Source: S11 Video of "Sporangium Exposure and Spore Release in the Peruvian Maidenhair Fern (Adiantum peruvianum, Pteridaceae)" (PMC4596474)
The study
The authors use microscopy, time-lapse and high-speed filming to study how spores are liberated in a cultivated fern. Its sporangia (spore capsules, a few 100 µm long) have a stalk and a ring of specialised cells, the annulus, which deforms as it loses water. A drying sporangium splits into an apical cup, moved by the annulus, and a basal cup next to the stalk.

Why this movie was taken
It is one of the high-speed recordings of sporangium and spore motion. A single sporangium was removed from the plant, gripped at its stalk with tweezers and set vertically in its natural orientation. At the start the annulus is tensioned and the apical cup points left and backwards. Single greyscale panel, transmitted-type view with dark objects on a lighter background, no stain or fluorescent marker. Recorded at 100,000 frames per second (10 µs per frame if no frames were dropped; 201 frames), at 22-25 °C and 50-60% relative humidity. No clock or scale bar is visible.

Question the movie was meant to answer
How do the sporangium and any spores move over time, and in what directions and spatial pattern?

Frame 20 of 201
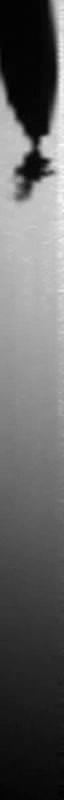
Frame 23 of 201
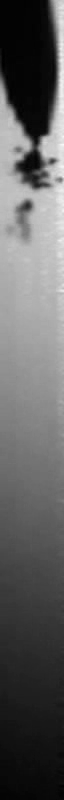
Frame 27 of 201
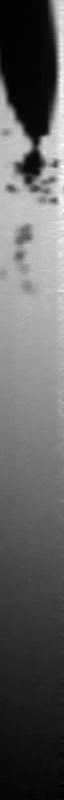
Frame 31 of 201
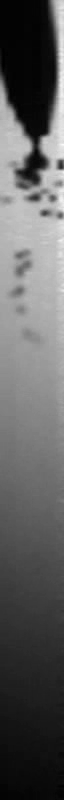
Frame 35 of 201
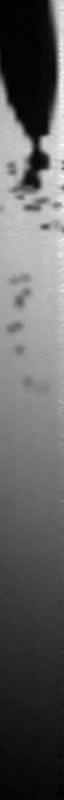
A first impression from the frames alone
Apparent late shedding may be one launch seen late: slow bodies trace back to the capsule at the time of the throw. The notes link later releases to ringing. Rough straight-line back-tracking on the contact sheets suggests otherwise. The dark straggler (about 0.06-0.07 capsule length per frame), blurred pair, down-left cluster and lower speck (under a third of the straggler's speed) all extrapolate to within the capsule's height near frame 17, although they become visible between about frames 41 and 85. The tongue and lip that appear after frame 140 extrapolate near the capsule top or just above it, with larger error. One launch with a very wide speed range would let slow spores stay hidden in the silhouette until they drift clear. This would explain releases without a kick after vibration has faded, and weakens summary idea 1. Gravity cannot supply these speeds: after 2 ms it adds only about 0.02 m/s. Hidden contact with the cup cannot be excluded.

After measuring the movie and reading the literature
Late fern spores: some thrown early, one later
Of ten bodies that seem to leave one fern capsule late, four can be traced back to the moment of the throw (only two of them with tight timing), one cannot have flown freely since then, one probably cannot, and four cannot be decided from this single view.

When the fern's annulus snaps, apical-cup spores shoot down at once, while other bodies seem to trickle from the capsule for nearly 2 ms. The first reader proposed that the trickle is an illusion: one throw with a wide range of speeds, slow spores hidden in the capsule's shadow. No second camera view exists, so contact cannot be tested. I back-tracked ten late bodies and asked whether each predicted path was really dark.

Four of ten fit. The dark straggler slows smoothly (time constant 566 frames). With that drag it was at x 36.4, y 155.7 at frame 17, inside the basal cup; a straight line is 12 pixels off. A down-left spore traces back likewise. Both leave the basal cup by frame 26, before the ringing reversal at frames 41-43, and outrun the basal cup's later swings. The neck edge did reach 1.02 pixels per frame at frame 36, and hiding behind the apical cup is possible. The cluster and lower speck are only compatible: the cluster's outline stays joined to the apical cup until frames 46-48, its drag path is bright in three early frames, and the speck allows any release in frames 17-47. The blurred pair is not late, being visible by frame 34; two fits to its tracked member differ by 5 pixels.

One of ten clearly fails. A small lip body seen in frames 72-93 drifts right at about 0.8 pixel per frame. At frame 17 it would be at x about -1 to 6, far left of the basal cup, and its path crosses visibly empty background until about frame 45. It gained or changed momentum later. Its path lies on the neck at frame 60, when the neck moves right at 0.71 pixel per frame against the body's 0.77. A ringing push is plausible, a hidden collision also; neither is seen. A second body (frames 141-161) probably fails. Four more lie at or outside the cup edge with drag but mostly pass without it, so they are undecided.

Three slow spores in two other recordings are compatible with release at the throw, but loosely timed. In S6 one is visible over the translucent cup, supporting masking.

The paper already attributes basal-cup shedding to recoil and bouncing, and says shedding is complete after the first recoil. Its figure of this movie stops at 200 µs. What remains new is the origin-time test, masking, and one body needing a later push, in one sporangium.

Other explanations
A. One launch for every body (first reader). For: 4 of 10 fit. Against: D fails, F probably, and the test has little power for slow bodies (the speck needs about 50 frames to cross the cup, two 24-frame ringing periods). About 10%.
B. All late bodies come from successive ringing reversals. For: D; the paper's word 'shaken'. Against: straggler and down-left spore are faster than the measured later swings and clear of the basal cup before frame 41. About 5%.
C. Collisions or brief adhesion between spores or with the apical cup set the slow speeds. For: the long tongue of touching bodies in frames 43-93. Against: no contact is resolved. About 35% as main cause for the lip bodies.
D. Gravity: under 0.02 m/s by 2 ms, too small (calculation).
E. Misidentified blobs or centroids pulled by the silhouette. Limits E, E-low, F, G, H and the pair. Body D survives use of only frames 77-89 (x at frame 17 = 5.9, 99% bounds 0.4-10.7).

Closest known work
PMC4596474 (opened) is nearest: same recording; already reports recoil and bouncing as the cause of basal-cup shedding and complete shedding after the first recoil. Left as new: the origin-time test, the point that slow spores are masked by the silhouette, and one body (D) that needs a later push. PMC4959704 (opened at its fern passages): review tabulating A. peruvianum (2.4±1, peak 5.0 m/s) and Polypodium aureum (10 m/s); nothing on staggered or masked release in those passages. PMC7264325 (Oxalis, consecutive seed ejection; abstract only, not opened): sequential triggering, a different mechanism. Noblin's and Schneller's work seen only as cited in the source paper.

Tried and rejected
Straight-line back-tracking (misplaces the straggler by about 12 px). Automatic local-minimum tracks for lip bodies (pulled by the silhouette; replaced by windowed centroids). Tongue tips as single bodies (several overlap). Tracking the pair's upper-right partner (failed). Treating the pair as late (visible by frame 34). Thresholding the S10 basal cup (failed; read by eye). S7 (too short), S8 and S9 (not scored). Apical-cup low-edge speed (contaminated by leaving spores). The 2.81 px/frame neck peak at frame 32 was set aside as a likely threshold jump; if real, it would weaken the argument from speed, though only for releases near that frame.

